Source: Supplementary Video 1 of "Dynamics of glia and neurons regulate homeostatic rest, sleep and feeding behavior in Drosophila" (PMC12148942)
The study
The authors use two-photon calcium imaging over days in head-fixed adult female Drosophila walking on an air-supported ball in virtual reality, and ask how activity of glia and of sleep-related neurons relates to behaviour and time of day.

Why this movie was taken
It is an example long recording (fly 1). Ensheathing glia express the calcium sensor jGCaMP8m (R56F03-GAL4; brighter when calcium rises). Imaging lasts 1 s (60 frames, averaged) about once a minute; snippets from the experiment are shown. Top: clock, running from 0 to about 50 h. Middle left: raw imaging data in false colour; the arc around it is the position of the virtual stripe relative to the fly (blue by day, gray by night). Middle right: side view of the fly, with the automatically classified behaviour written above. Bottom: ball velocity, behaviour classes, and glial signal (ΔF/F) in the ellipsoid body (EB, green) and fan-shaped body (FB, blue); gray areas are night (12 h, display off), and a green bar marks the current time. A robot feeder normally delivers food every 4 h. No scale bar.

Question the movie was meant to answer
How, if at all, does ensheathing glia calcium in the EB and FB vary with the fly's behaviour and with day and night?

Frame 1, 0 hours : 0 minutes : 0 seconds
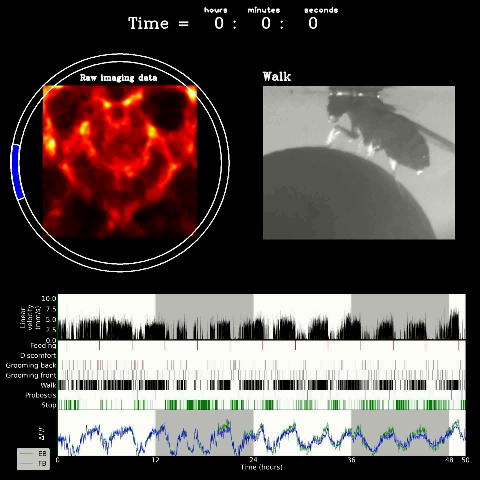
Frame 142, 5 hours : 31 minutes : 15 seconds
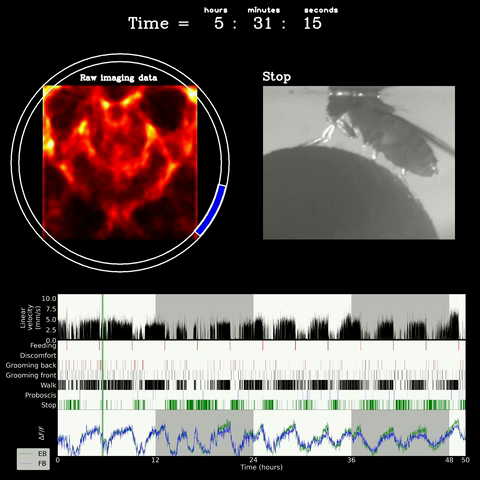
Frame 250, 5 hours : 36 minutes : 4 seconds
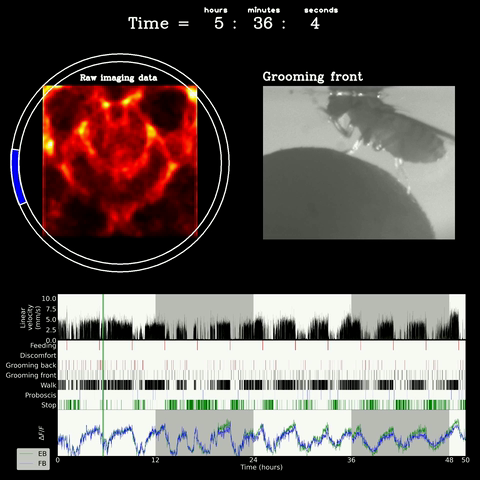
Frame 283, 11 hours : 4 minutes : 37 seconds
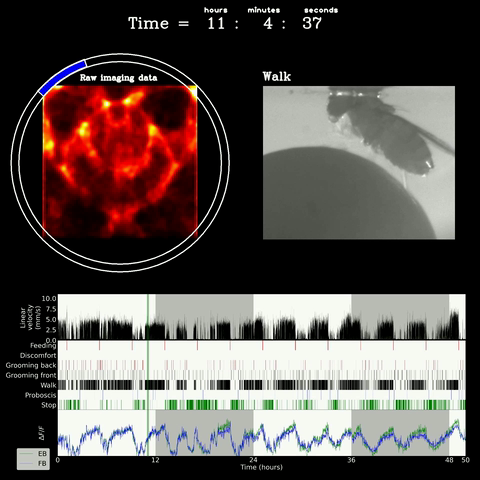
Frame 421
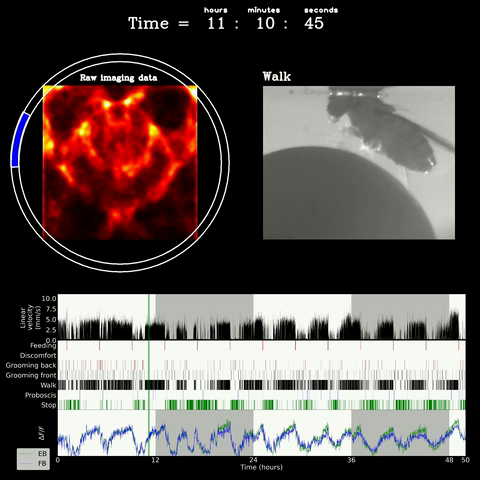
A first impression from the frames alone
Ensheathing glial calcium charges slowly during sustained walking, flattens toward a ceiling and discharges through stop-rich periods, by day and by night. Seen: EB and FB traces climb for one to several hours with walking, flatten near 9 and 44 h, and fall when stops accumulate. Full cycles occur in the light (5-11 h) and in the dark (16-22 h). Single pauses, grooming bouts and stripe swings within the shown windows leave the glial network nearly unchanged. Inference: the glia behave as a leaky, saturating integrator of waking activity, as a homeostat would, rather than as a sensor of instantaneous movement or of light. Walking, arousal, metabolic rate and hunger are still confounded.

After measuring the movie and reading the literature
Fly brain glia slowly track walking and rest
In fly brains, calcium in a class of support cells climbs over tens of minutes of walking and falls during rest, by day and by night, which is the main published result of the paper the movie comes from.

Ensheathing glia wrap brain compartments of the fly. The first reader saw their calcium climb with walking, flatten and fall during stops, day or night, and inferred a saturating homeostat.

What failed first. A ceiling is not general: with epochs cut at meals, a saturating curve clearly beats a line in 5 of 11 long walks of fly 1 and 13 of 31 overall, while 9 steepen and 5 do not rise; 44 h is no better than a line. The level ceiling is partly display: FB peaks stay level in the movie but sink to about a third or less in Supplementary Fig. S3b, the same recording. That the movie trace was drift-corrected is my inference. Independence from time of day therefore cannot be read from it, and the authors give circadian change about 40% of the FB signal. 'Not instantaneous movement' is too strong: they find minute-scale velocity coupling and onset spikes.

What holds. In fly 1 calcium rises in walk-rich and falls in stop-rich bins by day (+5.3, -9.0 px/h) and night (+3.7, -6.6). A leaky integrator trained on half of each recording exceeds its shift null in 12 of 12 half-fits, instantaneous walking in 10, and a meal clock in 8. Fly-1 time constants carry over to 5 of 5 other flies (r = 0.40-0.80). A velocity-driven integrator does better still in 8 of 12, so walking time itself is not established as the input.

Meals are the serious rival: they lock the cycle every 4 h and win in flies 2 and 6. Yet 5 of 6 walk stops far from meals bring the same fall as those near meals, and in fly 2, with meals missed, 9.4 h of walking leaves calcium flat. Meals without rest afterwards do not occur here (0 of 60), so only the authors' blocked-ball trials separate feeding from rest.

All of this is the paper's headline. Fig. 1 gives exponential rise and fall, Fig. 4 saturation under sleep deprivation and the model, Fig. S21b the fit to this very recording, Fig. S9 the plateau check. Ext. Data Fig. 6 shows decay slowing at 4-6 min, so a single discharge constant is a simplification. The perturbations the reader proposed were done; a blocked ball raised calcium because flies pushed, so effort is the better word. Homeostatic function remains inferred. My comparisons are checks in six flies, not new biology, and the finding scores low.

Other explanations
1. Meal clock or hunger as sole driver (about 10%). For: meals lock the cycle; the clock wins in 4 of 12 half-fits and keeps partial r up to 0.59 given the integrator. Against: 5 of 6 walk stops away from meals fall just as far; blocked ball after feeding keeps calcium high (Fig. 3e,f). Cannot be separated fully here: 0 of 60 meals were followed by walking above half of the time.
2. Instantaneous movement as sole driver (under 5%); as a second component it is real. For: partial r 0.35 in fly 2 and 0.22 in fly 4; Fig. S19 minute-scale velocity link in six flies, Fig. 3g onset spikes. Against: worse in 10 of 12 half-fits.
3. Light or time of day as sole driver (under 5%). Against: cycles in light and dark; r 0.41 at most held out. For a part: the paper gives circadian change about 40% of the FB signal (Fig. 2f), and the movie trace looks drift-corrected, so 'not time of day' is overstated.
4. Effort or speed rather than walking time (about even with it as the input). For: velocity integrator better in 8 of 12; blocked ball. Not separable here.
5. Bleaching, focus, sensor saturation or pH as cause of the cycles (under 5%). Slow drift is real but the cycles reverse many times. The authors' saturation check, Fig. S9, puts most plateaus below the recorded maximum. I did not test pH or focus.

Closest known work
PMC12148942 (opened; the source, and the nearest known): same claim, same recording, same model, plus blocked-ball and sleep-deprivation tests. What is left: held-out halves, a meal-clock rival and fly-1 constants carried to other flies, which are checks rather than new biology. Not opened, abstracts only: PMC10849968 (fly glia transcripts integrate homeostatic and circadian signals; gene expression, not calcium); PMC11001586 (glial lipid and mitochondrial oxidation depend on prior wake; different readout); PMC12889612 (zebrafish astrocyte calcium high in the passive state after futile swimming; different animal and timescale).

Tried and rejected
EB digitisation in fly 1: blue overdraws green, 196 of 408 columns lost, so FB only. Walk-after-meal test: no meal with walking above half afterwards. First ceiling test included post-meal drops; repeated with epochs cut at meals. Three exponential fits in a check failed badly (dAIC above +10) and count as not saturating. Slopes in flies 4 and 6: too few walk-rich bins (2-14). Forced rest or wakefulness cannot be run on these movies; only the paper's own trials address it. Five literature searches found no independent earlier report.

